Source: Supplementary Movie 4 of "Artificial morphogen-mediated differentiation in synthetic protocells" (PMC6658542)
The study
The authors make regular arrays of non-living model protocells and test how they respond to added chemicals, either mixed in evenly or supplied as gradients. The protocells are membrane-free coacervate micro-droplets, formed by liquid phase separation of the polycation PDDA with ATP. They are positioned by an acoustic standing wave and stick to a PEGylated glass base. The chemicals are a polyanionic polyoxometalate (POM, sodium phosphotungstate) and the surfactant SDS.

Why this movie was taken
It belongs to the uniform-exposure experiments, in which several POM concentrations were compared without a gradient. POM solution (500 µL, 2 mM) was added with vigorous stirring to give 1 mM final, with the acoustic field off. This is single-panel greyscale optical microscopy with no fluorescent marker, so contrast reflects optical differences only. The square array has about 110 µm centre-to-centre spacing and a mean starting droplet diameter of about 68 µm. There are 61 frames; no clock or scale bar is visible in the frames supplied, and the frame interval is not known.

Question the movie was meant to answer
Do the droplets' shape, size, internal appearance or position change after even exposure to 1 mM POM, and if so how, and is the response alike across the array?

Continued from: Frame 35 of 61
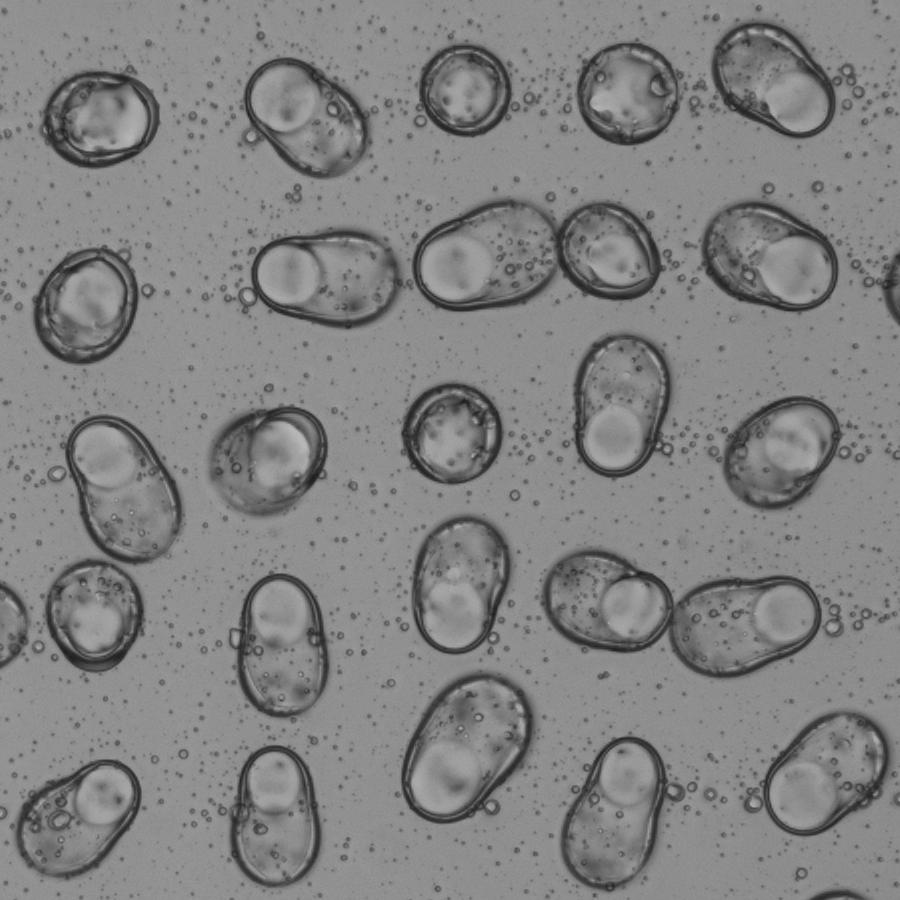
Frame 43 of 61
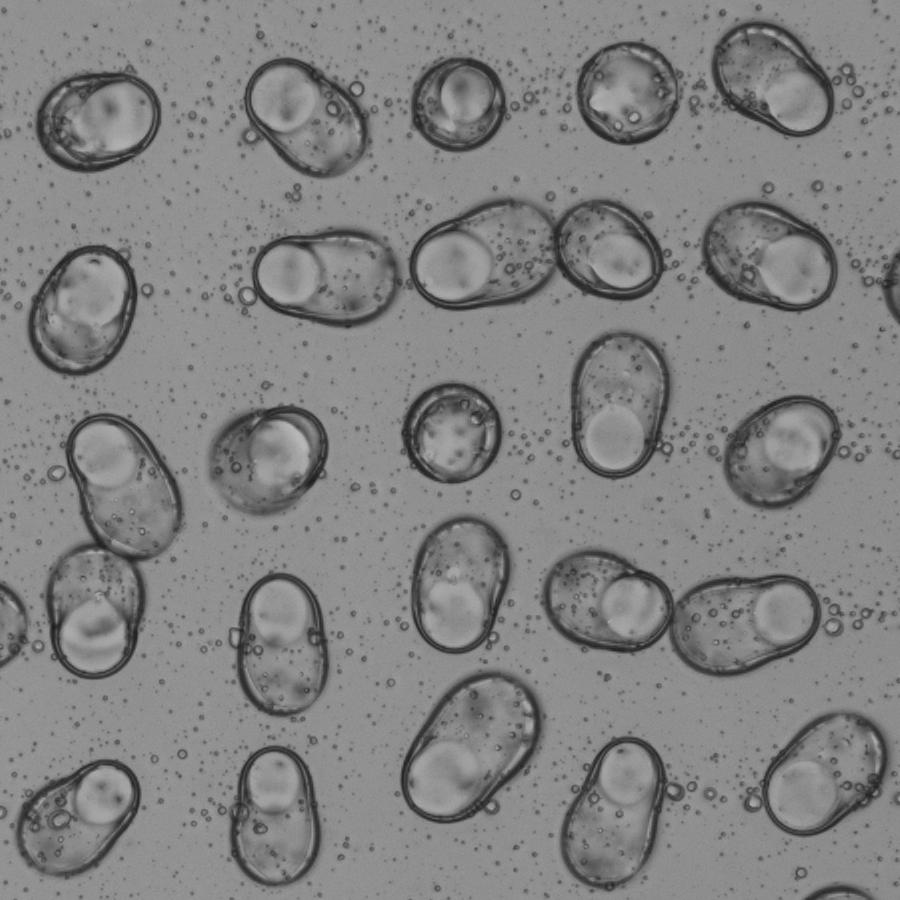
The array is close to a steady state: most vesicles keep their length and shape, so osmotic entry and wall tension are probably near balance, while a few latecomers finish the same transformation.

The clearest latecomer, at the array's edge, has a crescent that bulges past the body as a distinct cap with a shoulder on each side at frames 35 to 36, as if coacervate were emerging through an opening in stiffer, older skin. The cap then thins, is reduced to an ordinary rim by about frame 40, and leaves a clear lobe while the vesicle lengthens by roughly 20%, mostly by frame 39. Its clear end also advances slightly, so that end is not always a fixed anchor. Growth brings it against its neighbour without visible fusion.

One of the three round holdouts responds around frames 40 to 43. A sharp pale disc appears near its former centre as its still-round body shifts about 9 µm, consistent with adhesion at the disc and tilted, partly end-on growth.

The other two stay round but keep working inside: in one, the vacuole regrown at the rim is lost again at frame 40, and in the other a bright vacuole that disappeared at frame 33 regrows and is lost at 42. Water probably still enters their coacervate and is passed to the main cavity by fusion.

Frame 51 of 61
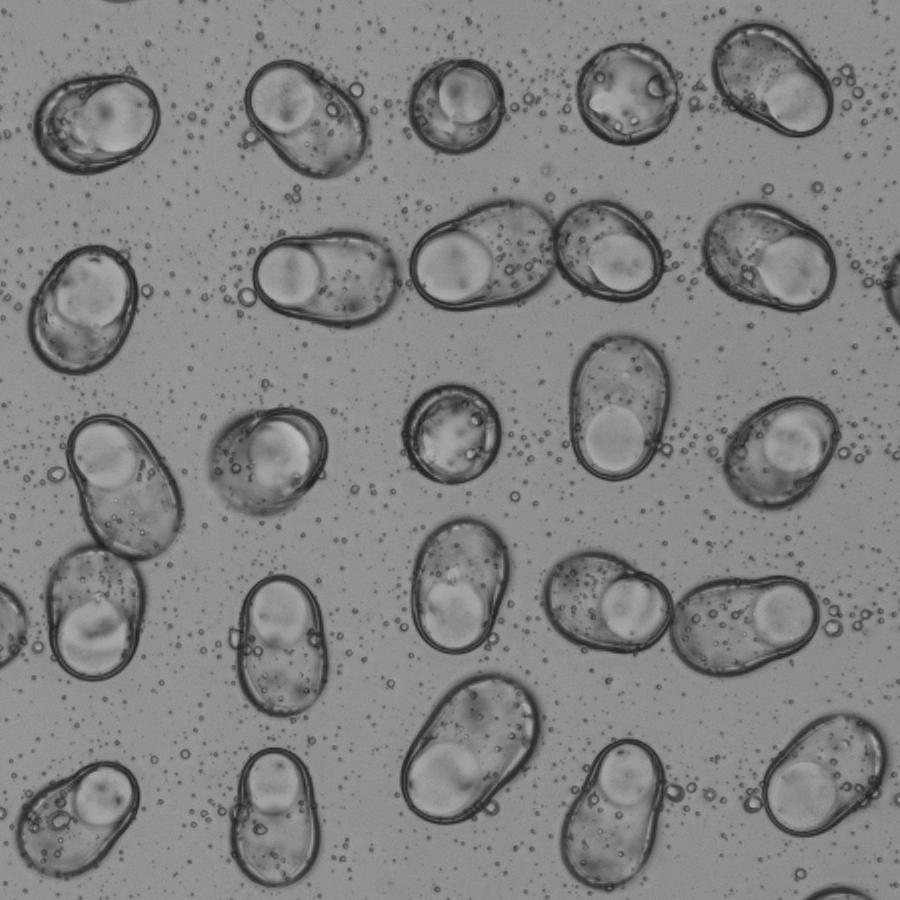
The array's outer form is now essentially at steady state: nearly all vesicles keep the same length, outline and pale disc from frame 43 to 51. Osmotic entry has probably run down to match wall tension, or the POM-rich skin has become too stiff to yield. Because the shapes stay pear-like or egg-like instead of relaxing to spheres, the wall is probably solid-like and sets the form, as surface tension on a liquid would round them up. The touching vesicles still keep separate rims, which adds time to the case against fusion.

The late responder from frames 40 to 43 has all but stopped, its body edging only a micrometre or two further from the disc, so its growth stayed small.

The two round holdouts do not elongate, but their interiors are not at rest. In one, a pair of small vacuoles regrows at the same place on the rim where earlier ones were lost at frames 29 and 40, and they fuse into one large vacuole by frame 48; a bright vacuole also regrows in the other. Repeated growth at fixed places suggests that water still enters the remaining coacervate there, while the outer wall holds.

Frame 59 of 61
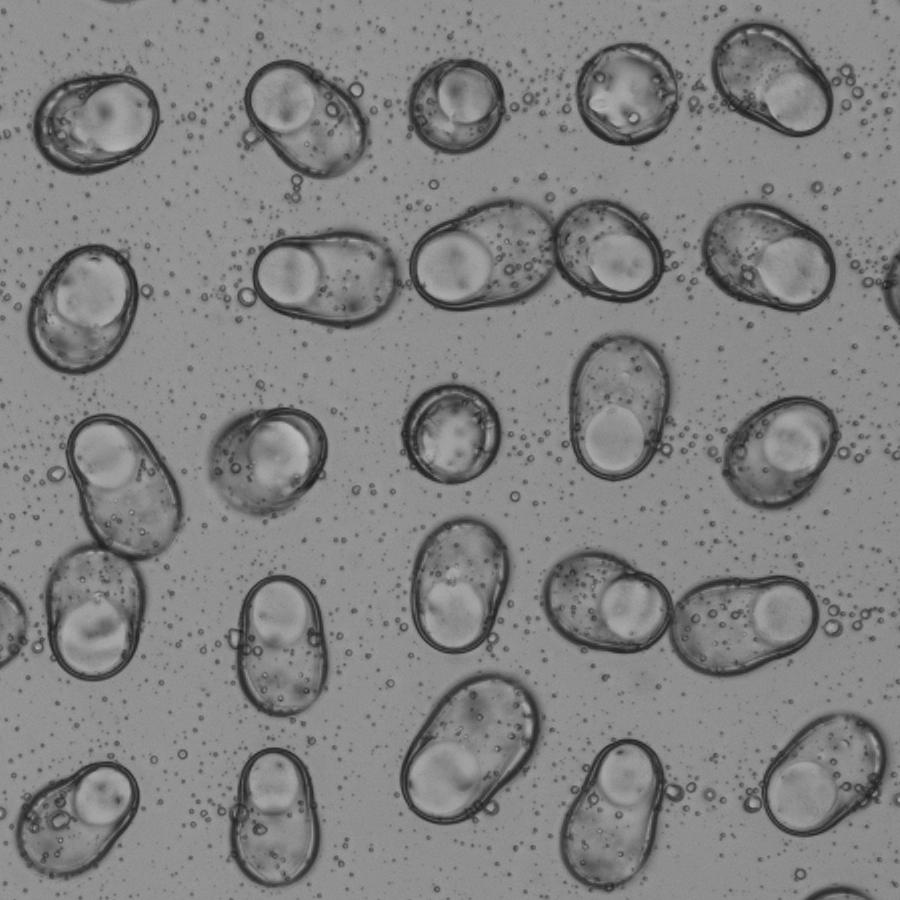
The array's outer form stays at its steady state: the elongated vesicles keep their length, outline and pale disc from frame 51 to 59, and the late responder has stopped too. With POM still presumably present, this lasting arrest suggests that shape change is essentially complete, with osmotic entry balanced by a stiff, probably PDDA/POM-rich wall. Touching vesicles still keep separate rims.

The clear internal changes are in the two round holdouts, where the cycle of vacuole growth and loss runs on. The large rim vacuole in one shrinks at frame 54 and is gone at 55, its third such loss after frames 29 and 40, and small vacuoles are visible there again by frame 59. In the other, a bright vacuole disappears at frame 56, after earlier losses near 33 and 42. Neither droplet visibly changes its outer diameter, although a vacuole this small would alter it too little to see. Fusion with the main cavity is the simplest reading; release through the wall remains possible. Their interiors therefore probably still contain fluid coacervate that goes on taking up water inside a wall that has not yielded.

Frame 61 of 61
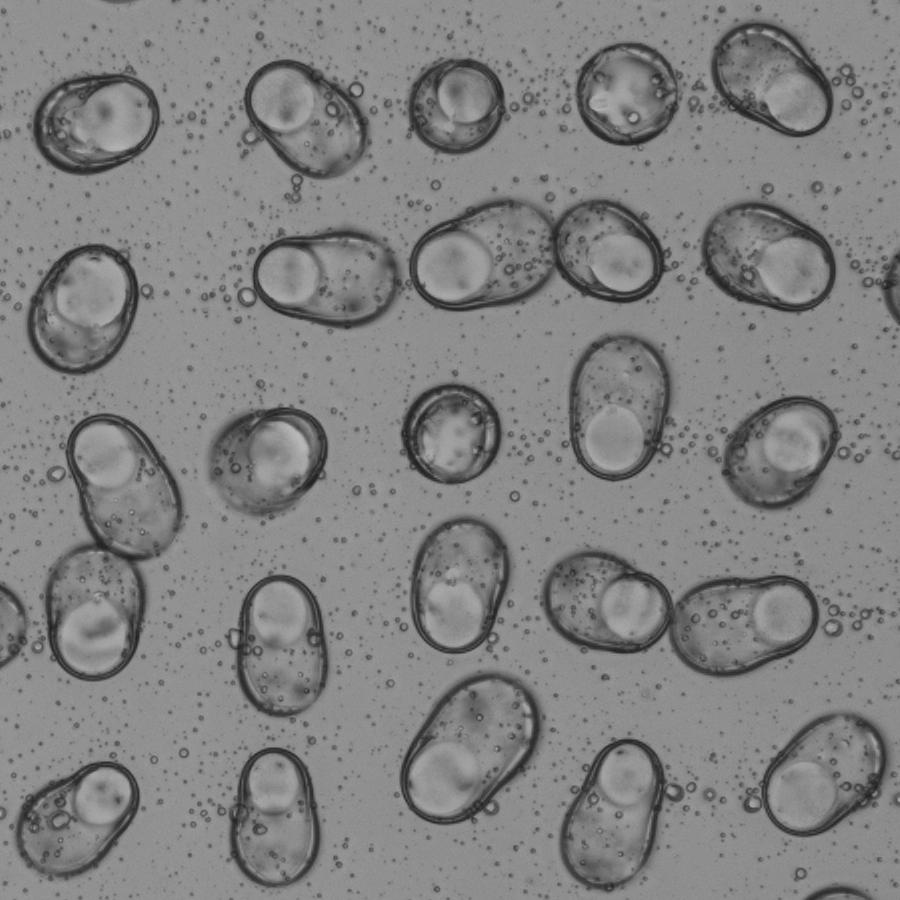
The protocells' outer forms do not visibly change over these last frames: every vesicle keeps its outline and pale disc, and touching neighbours stay unfused. The arrest noted at frame 59 therefore holds to the end, probably with a stiff PDDA/POM-rich wall balancing whatever osmotic drive remains. One round holdout is still active inside, as two small vacuoles enlarge again at its usual rim site, starting a fourth round. One or two small satellites between the rows creep by a micrometre or two while the vesicles stay fixed, so the large bodies are still anchored and the surrounding water is probably still fluid.

Across the movie, even exposure to POM gave a shared early response of contraction, vacuolation and swelling, then a variable late one: 22 vesicles elongated (one of them probably largely out of the focal plane), one slightly, and two stayed round. Shared chemistry probably set the early steps, while local wall strength, coacervate distribution and adhesion set the final shape. Optical contrast alone cannot confirm the wall's composition or a watery interior.

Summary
The protocells begin as uniform PDDA/ATP liquid droplets (frame 1) and become hollow-looking, mostly elongated bodies with a wall that holds its shape. POM probably displaces ATP from PDDA, starting at the surface. All 25 droplets first contract by about 11% in diameter within one frame step (7–8) and their rims thicken, consistent with a dense POM-rich skin. Vacuoles then appear beneath the rim (frames 10–11). Swelling begins at the same time and speeds up from frame 12, probably because freed ATP and counterions draw in water; the droplets regain their starting size by about frame 14 and exceed it by 7–9% at frame 20. The vacuoles merge into one dominant cavity in most droplets by frames 20–24. Coacervate collects in a one-sided crescent that bulges past the body, then dwindles as most vesicles lengthen away from it (about frames 22–35, latecomers to 43). This suggests that the crescent supplies new wall. Outer growth stops by about frame 43 and the shapes persist to frame 61, as expected if a stiff wall balances the remaining osmotic drive. Related POM vesicles have a POM/PDDA membrane, a coacervate layer beneath it and a watery interior (PMC6941959, PMC9910039). The frame interval is unknown, so these stages have no real durations.

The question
The movie answers clearly that shape, size and internal appearance all change. Droplets contract (frames 7–8), vacuolate (10–14), swell and consolidate (10–24), then elongate, most to about 1.6 times their starting diameter (22–43). The crescent ends stay within several micrometres, which mostly holds the array, although growth shifts droplet centres and brings some neighbours into contact (43, 61).

Uniformity is only partial: the early steps are shared and nearly synchronous, but 22 droplets elongate (one probably largely out of plane), one slightly, and two stay round (61). Bulges point in varied directions, which argues against a gradient. Wall composition and a watery interior remain unproven, and there is no untreated control. In the companion movies, 2 mM POM gives a similar contraction, vacuolation and consolidation but the vesicles stay round, 0.5 mM leaves several compartments per droplet, and 20 mM quickly creases the droplets; among these doses, widespread elongation is seen only at 1 mM.

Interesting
1. Elongating vesicles keep a clear lobe, with a sharp pale disc, inside the original footprint, while the rest of the body moves out over satellites that stay on the glass and show through it. The body seems to be carried away from the crescent rather than stretched at its far tip. The older skin may have opened locally, perhaps where contact with the glass shielded it from POM, letting crescent coacervate form new wall. Polarised growth is clear; its mechanism is uncertain. Fluorescent PDDA, pulse-labelled skin and confocal side views would test it.

2. Two droplets never elongate, yet each repeatedly grows small vacuoles at nearly fixed places near its rim and loses them abruptly (near frames 29, 40 and 55 in one; 33, 42 and 56 in the other). Water probably keeps entering their coacervate and passing to the main cavity, so arrested shape is not internal rest. The cycles are clear; why these two never yield is a guess. Puncturing their walls, or varying external osmolarity, would test whether yielding needs a threshold.

3. Touching vesicles keep separate rims, and satellites form rings early without visibly elongating. A solid-like skin could block fusion, and small droplets may lack enough coacervate reserve. I am fairly confident of the first and less so of the second. Micropipette aspiration, forced contact before and after POM, and size-graded arrays would test both.

